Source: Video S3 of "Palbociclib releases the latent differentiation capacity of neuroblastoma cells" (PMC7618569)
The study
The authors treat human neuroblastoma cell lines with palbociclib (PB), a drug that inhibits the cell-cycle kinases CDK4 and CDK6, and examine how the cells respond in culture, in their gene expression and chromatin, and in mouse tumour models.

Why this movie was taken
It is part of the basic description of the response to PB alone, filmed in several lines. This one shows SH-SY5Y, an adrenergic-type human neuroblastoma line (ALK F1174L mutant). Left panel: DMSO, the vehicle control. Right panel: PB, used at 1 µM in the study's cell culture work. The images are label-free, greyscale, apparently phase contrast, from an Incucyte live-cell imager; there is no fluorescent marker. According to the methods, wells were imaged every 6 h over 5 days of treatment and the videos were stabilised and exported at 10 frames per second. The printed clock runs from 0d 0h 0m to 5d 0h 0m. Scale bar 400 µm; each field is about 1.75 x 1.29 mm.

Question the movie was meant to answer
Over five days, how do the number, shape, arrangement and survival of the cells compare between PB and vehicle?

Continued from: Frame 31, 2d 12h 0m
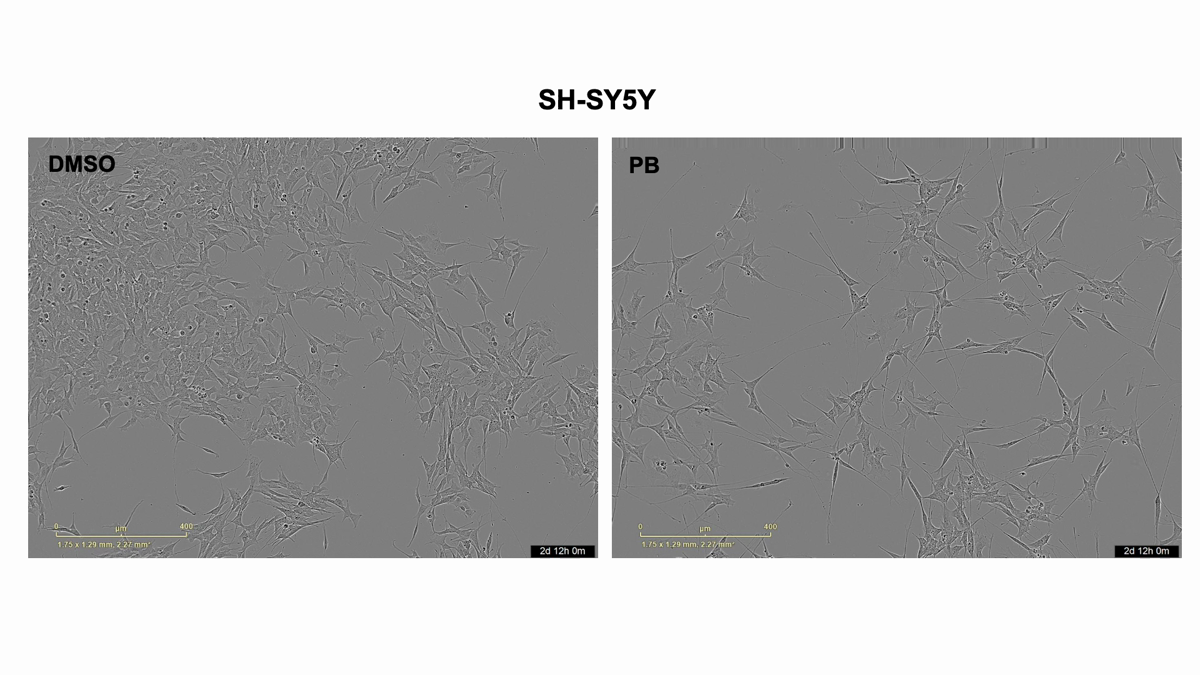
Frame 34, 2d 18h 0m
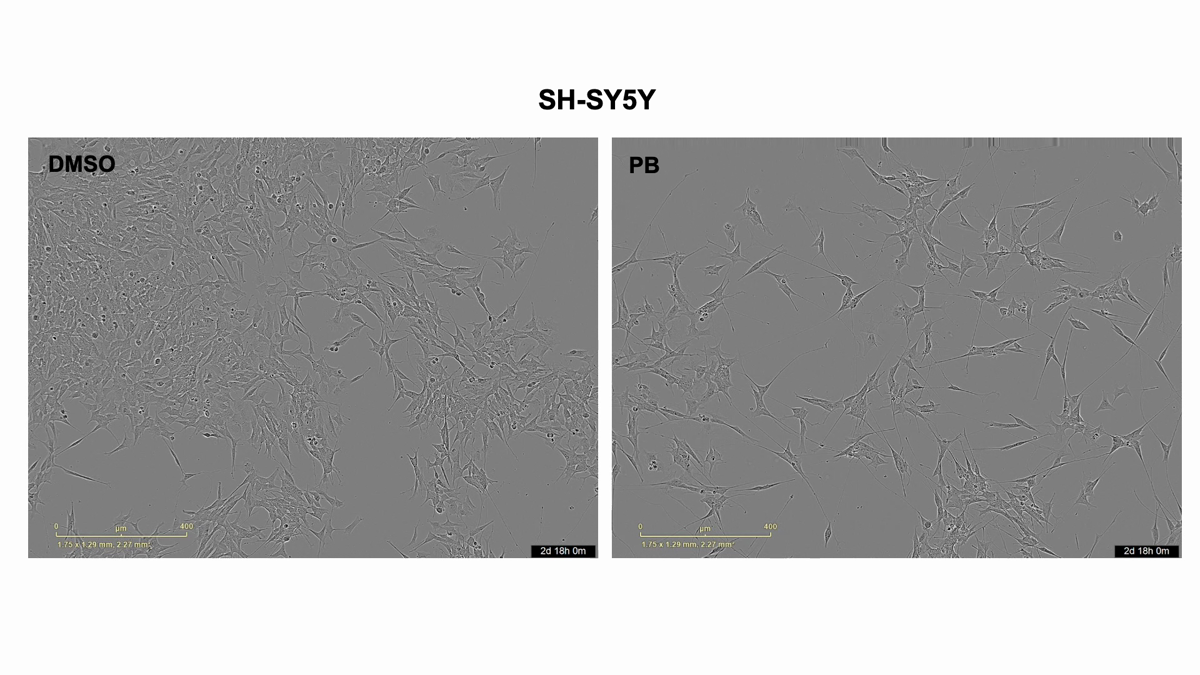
Vehicle cells continue to fill the space between colonies, while palbociclib-treated cells rearrange without obvious expansion. The vehicle sheet has advanced across more of the gap toward the central islands, and spindle cells extend beyond its lower margin. Rounded cells remain scattered through the dense interior, fewer along the left side than 6 h ago but still consistent with asynchronous mitosis at high local crowding, so contact has not visibly shut down the cycle. The two rounded clusters near the sheet's lower edge persist for another 6 h, strengthening the case that those are dying or loosely attached cells.

PB cells remain sparse, with few rounded forms. A tight group of about four small rounded bodies near the lower left stays in nearly the same place, as it has since 1d 0h, far too long for ordinary mitosis. The separated upper-central pair has lost most of its long processes, probably by retraction as the cells moved. Other processes hold on: one cell beside the left colony has kept its swollen process tip in the same spot for 12 h while its body moved away, and a left-edge cell keeps a long, beaded process. The population therefore looks slowed in proliferation and elongated, with some processes anchored for many hours and others still being remodelled.

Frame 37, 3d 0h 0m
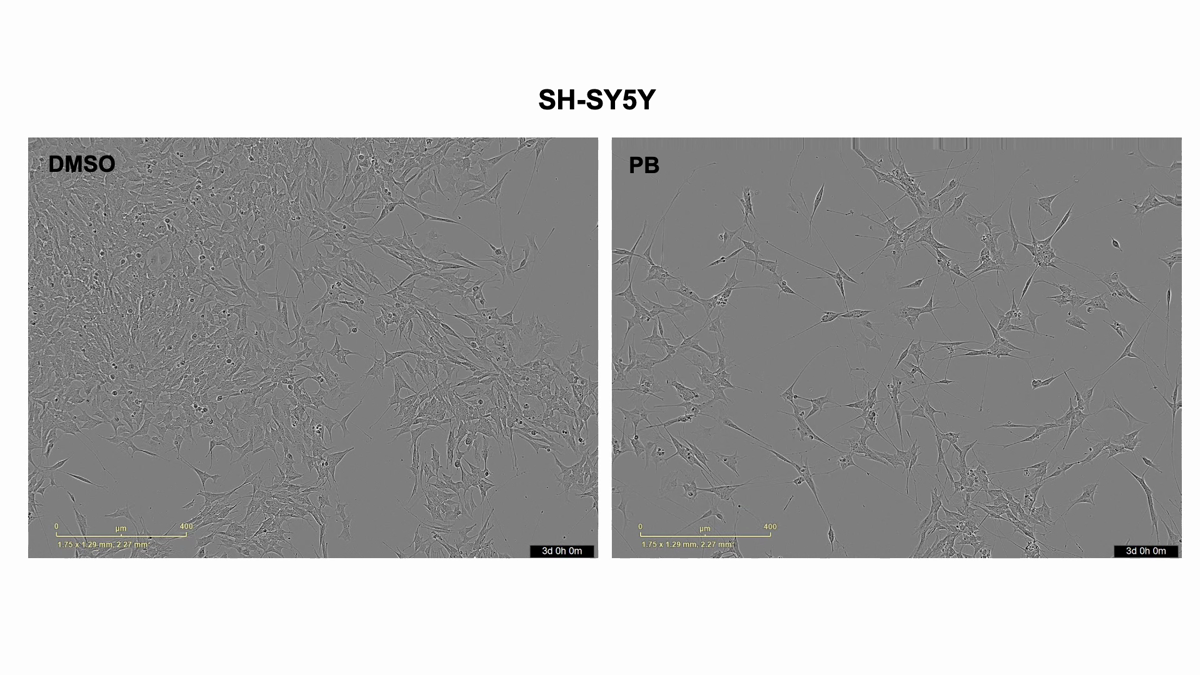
Vehicle cells are becoming collectively organised as they crowd. Between the upper islands and the right-edge group, many now lie side by side in diagonal streams where neighbours were less ordered at 2d 18h. Elongated cells that steer along one another would produce this, with proliferation probably adding the crowding. The central gap persists, though cells reach into it from both margins. Scattered rounded cells fit continued division, but a cluster near the sheet's lower edge remains, still pointing to dying or loosely attached cells.

A vehicle cell at the upper right margin probably keeps the straight process seen at 2d 18h; it is now roughly 220 µm long and its swollen tip has advanced and swung aside. Neither such length nor 6 h persistence is therefore specific to PB.

Palbociclib-treated cells remain too sparse for comparable streams. The lower colony has loosened into elongated strands, and the right-hand groups have re-formed as chains, without clear gain in number or widespread death. Drug-treated cells thus appear slowed in cycling, but not in motility.

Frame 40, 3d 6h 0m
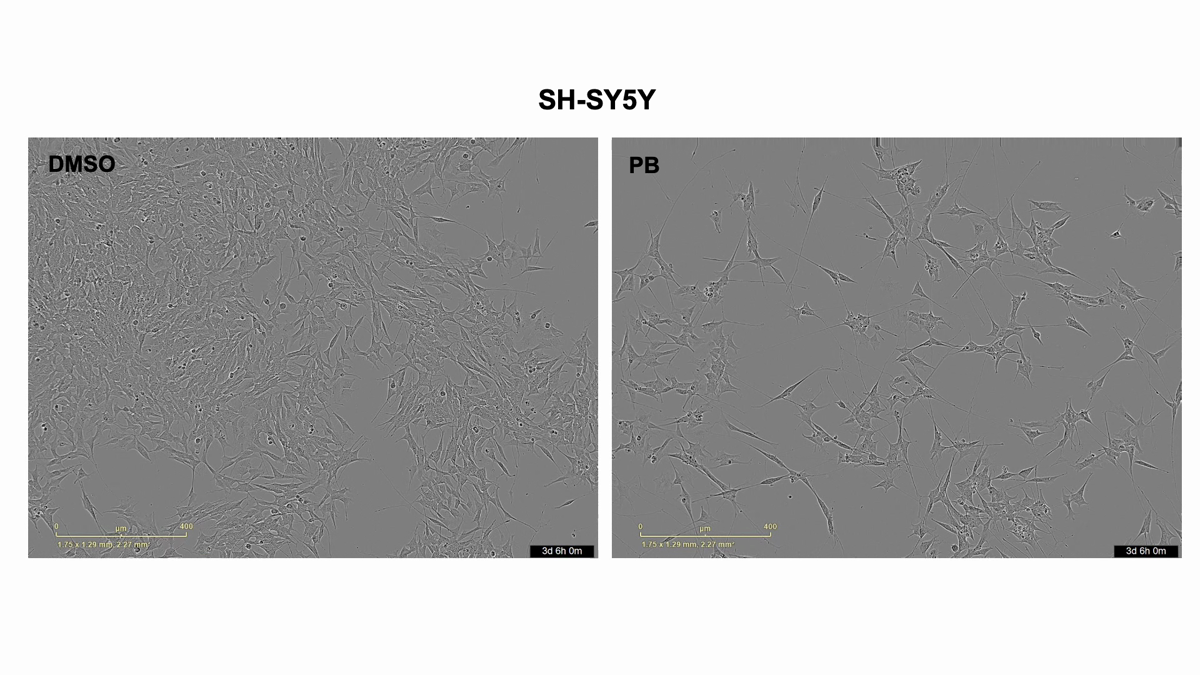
Vehicle cells are closing their remaining open space. The large sheet has spread down to meet the island below along more of its margin, and spindle cells have moved into the central gap from its upper end, narrowing it. Migration can explain this over 6 h, with continuing division, suggested by scattered rounded cells, supplying the cells. Rounded clusters near the sheet's lower edge persist in about the same places, still favouring dying or loosely attached cells. One unusually large, flat cell sits among the small ones, apparently with two nuclei; it may be a substrate-adherent variant, as known in this lineage, or a failed division.

Palbociclib-treated cells again reshuffle without clear expansion. The right-hand chain has broken into smaller groups, and in the lower left strongly elongated cells lie nearly end to end. A spindle group left of centre has become a compact clump with rounded parts, which could be retraction, late division or early death. Widespread death remains absent.

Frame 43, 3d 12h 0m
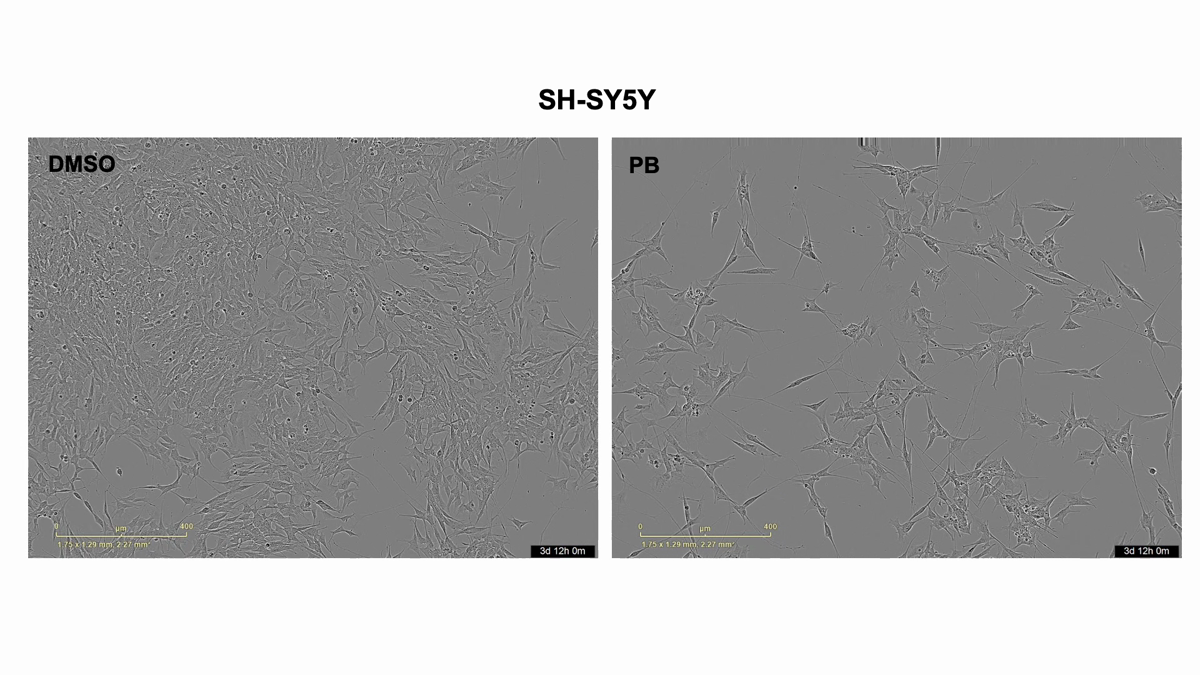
Vehicle cells are still dividing despite crowding. Small rounded bodies, singly and in pairs, look more numerous through the upper left of the sheet, and a new cluster has appeared among the spindle cells at the top of the central gap, where cells were flat and stretched 6 h ago. Local mitosis fits this sudden rounding best, though death in the crowded sheet could contribute. Cells also reach farther into the lower-left opening as a thin chain, while the central gap remains open. Of the rounded clusters near the sheet's lower edge, only one is still clearly in place, so the others may have been shed, displaced or respread.

Palbociclib-treated cells again regroup without clear gain in number. The right-central chain has drawn into a compact group, while other cells stretch long processes along the right edge. The compact clump left of centre persists, making ordinary mitosis unlikely; retraction, mutual adhesion or early death remain possible. Cell-cycle restraint is therefore still accompanied by active motility, without widespread loss.

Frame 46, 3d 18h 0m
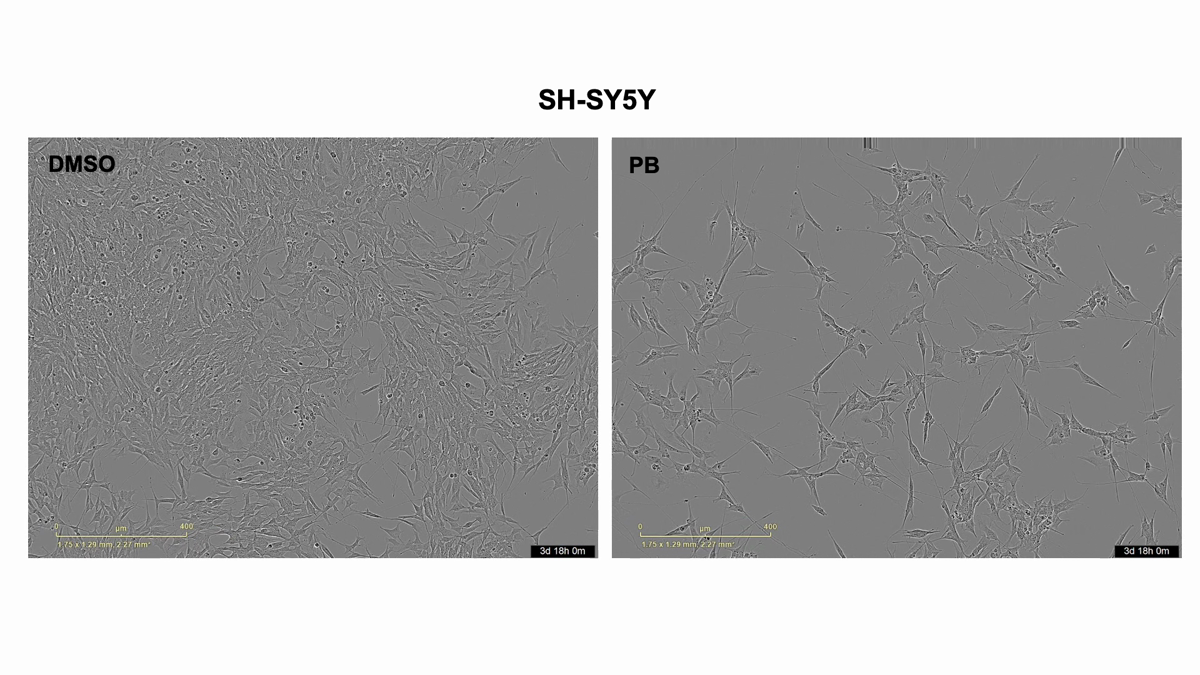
Vehicle cells have nearly sealed the central gap. Spindle cells from both margins now meet or almost touch across its upper part, leaving a narrow opening below. That much closure in 6 h needs migration, while proliferation supplies the crowd behind it. The rounded cluster at the top of the gap has mostly given way to flat, elongated cells, as expected if many divided and respread. Near the sheet's lower edge, by contrast, the small persistent cluster now looks like a larger patch of tightly packed bodies of uneven size. Local death is a likelier reading there than synchronous mitosis, though without a death marker it stays unproven.

Palbociclib-treated cells remain sparse, with no clear gain in number. The compact clump left of centre appears to have opened into an elongated chain, so reversible retraction and adhesion now fit it better than early death. A right-hand group has meanwhile become compact, and a right-edge cell keeps a long process. These cells still remodel their shape and contacts while proliferation is restrained.

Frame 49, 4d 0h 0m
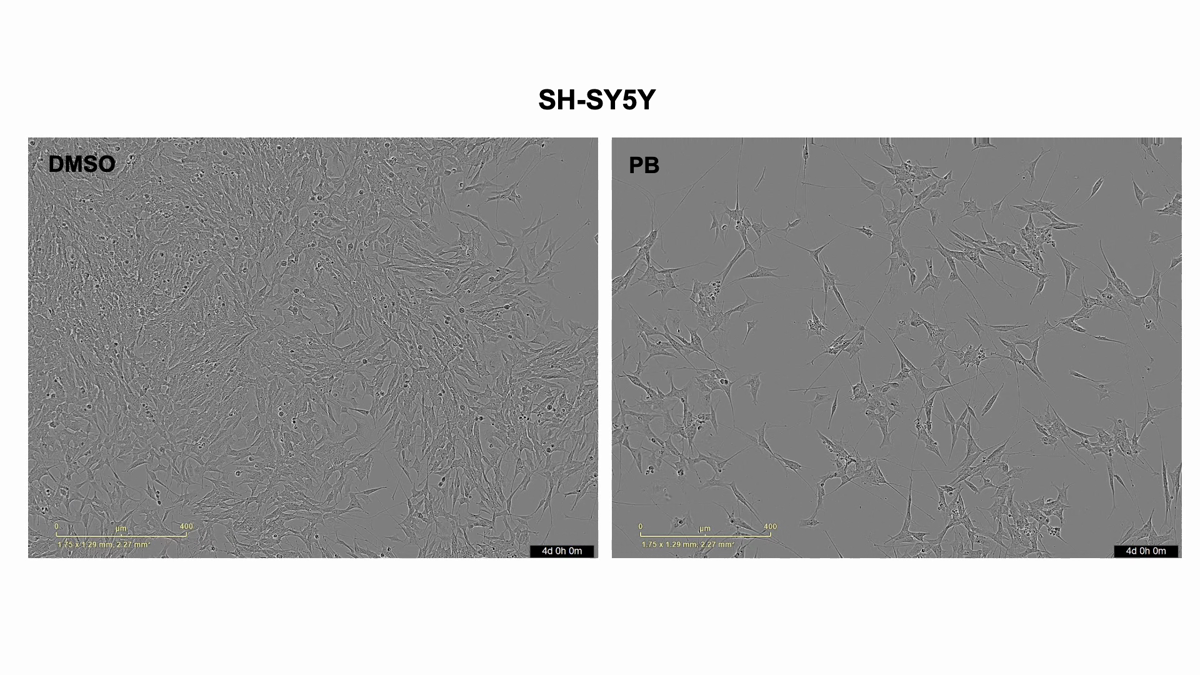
Vehicle cells have turned most of the central gap into continuous sheet. Its upper part is now bridged by overlapping spindle cells, leaving a smaller opening below, and cells also fill in around the lower right. Aligned streams now run through this region, so migration and mutual steering probably drive the closure while division supplies cells; scattered rounded cells persist. The packed patch of bodies near the sheet's lower edge has shrunk to a few. Shedding or displacement of dying cells could explain this, but so could respreading, so the apparent enlargement at 3d 18h did not mark spreading death.

Palbociclib-treated cells still leave most of their substrate open, without clear gain in number. The compact right-hand group has given way to an elongated, branching chain, probably by respreading, while the chain left of centre has split into spindle cells and a clump. The long right-edge process is gone, but a long, beaded process reaching up from the left-edge group has kept much the same course since 2d 0h, so some PB processes last almost two days. Several groups hold small rounded bodies, possibly some death or residual division, but most cells remain attached and motile.

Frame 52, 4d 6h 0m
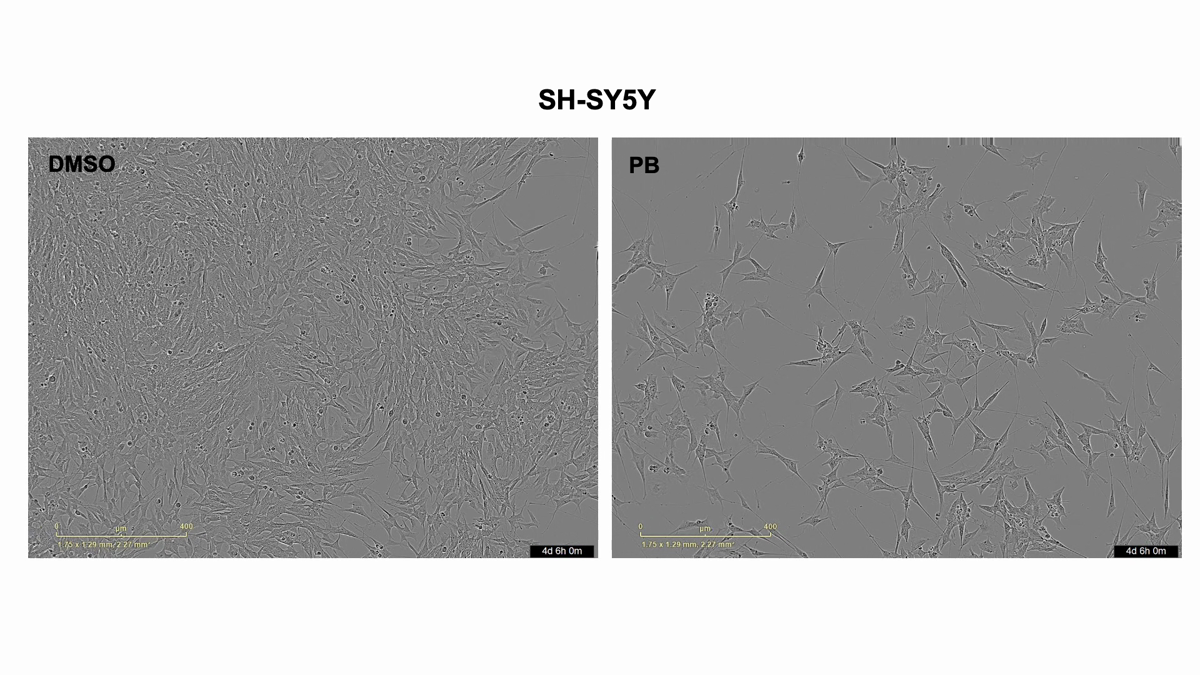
Vehicle cells are running out of free substrate. Spindle cells have filled most of the lower central opening and nearly all of the lower-left one, so empty space is now mainly in the upper right corner, where elongated cells are moving in. Filling this fast again needs migration, with proliferation probably supplying the pressure behind it. Scattered rounded cells and pairs persist, and a small new group lies near the lower centre, so crowding has not visibly ended division, though some of these bodies could be dying.

Palbociclib-treated cells keep dispersing and regrouping across mostly open substrate. The branched group at the upper left has separated into spindle cells, the right-hand chain has broken up, and cells left of centre now radiate from a knot of small rounded bodies. Long, fine processes still link several distant cells. A rounded cluster on a left-hand group remains in nearly the same place, favouring dying or loosely attached cells over mitosis. Most cells stay spread and motile, consistent with cytostasis rather than widespread killing.

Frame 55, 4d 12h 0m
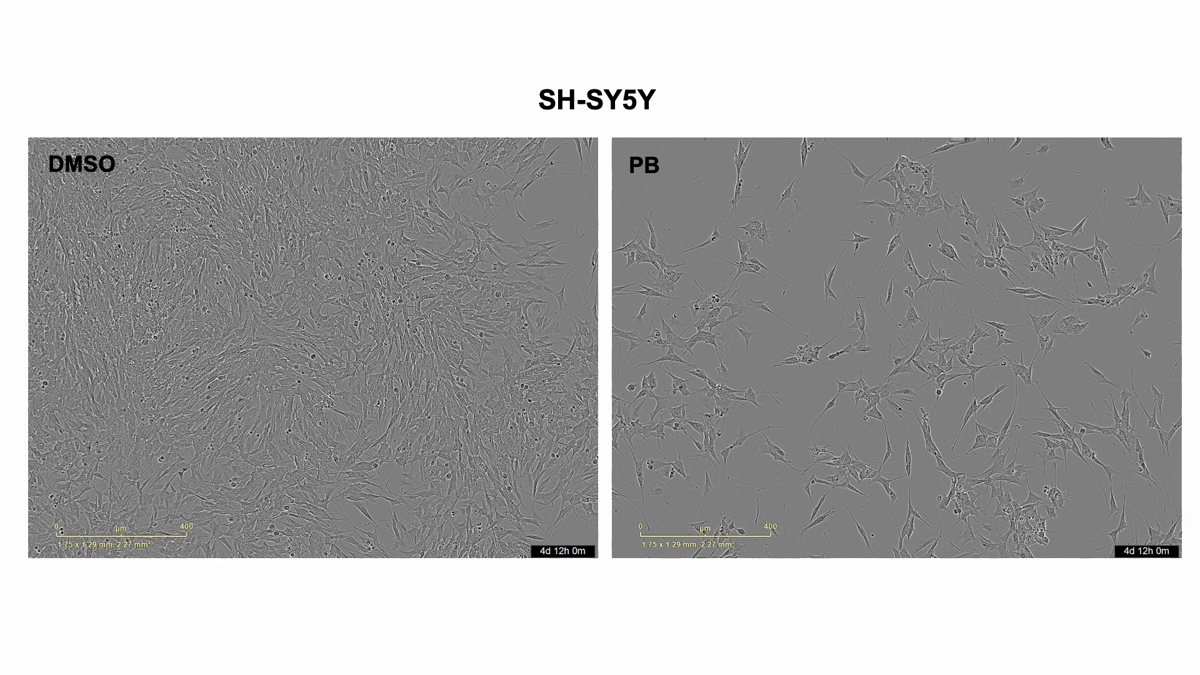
Vehicle cells are packing and aligning more than gaining ground, as expected once little free substrate remains. Their streams now curve more coherently through the middle of the sheet, and spindle cells have further filled the lower central opening, while the upper right corner stays partly open. Mutual steering between elongated neighbours probably drives this ordering, with division adding crowding. Scattered rounded cells and pairs continue to fit mitosis, but a small group near the lower centre remains in roughly the same place, so some may be dying or loosely attached.

Palbociclib-treated cells keep exchanging partners without clear gain in number. Central cells have gathered into a broader cluster and upper right cells into a longer chain, while spindle cells around the left-of-centre knot have dispersed, leaving a small clump. A patch of rounded bodies near the lower right persists, favouring local death or loose attachment over mitosis. Most cells remain spread, many with fine processes, so restrained proliferation still best explains the empty substrate.

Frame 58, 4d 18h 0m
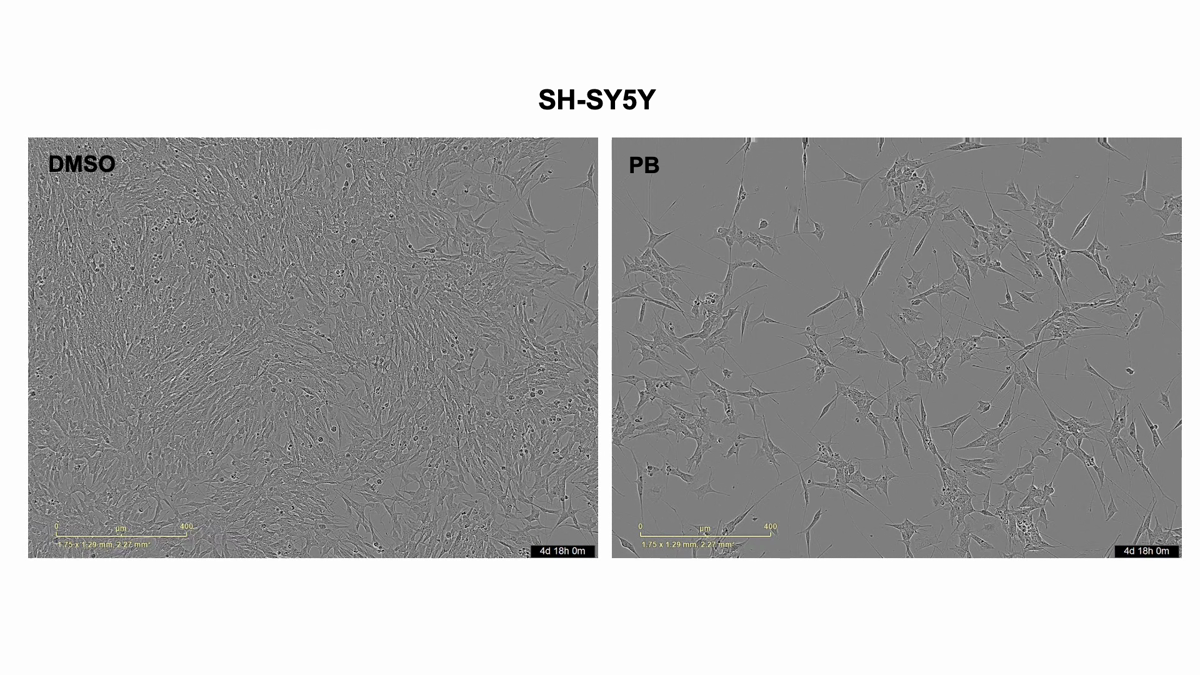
Vehicle cells are close to confluent, and their sheet is now mostly reorganising rather than expanding. The curved streams keep much the same paths through the middle, as expected if closely packed spindle cells hold one another in alignment, while the upper right corner stays thinly occupied by a few elongated cells. Rounded bodies in the upper left have changed position or been replaced, which fits continuing asynchronous division, although death within the crowded sheet could add to them.

Palbociclib-treated cells again change contacts, and they now show more rounded bodies than at any time in the first four days. Their occupied area has also begun to creep up, by several per cent in 6 h. A few cells escaping the block and dividing could explain both, but flattening could add area and dying cells could add rounded bodies. Cells near the right edge now form a long diagonal chain toward the central group, while the upper right chain has split into smaller clusters. The left-of-centre clump has opened into more spread cells, consistent with reversible clustering. In contrast, the upper group has become more compact. The left-hand knot of rounded bodies, in place since 3d 6h, and the rounded patch near the lower right both persist, so local death remains possible there. Most cells stay attached, many with long processes.

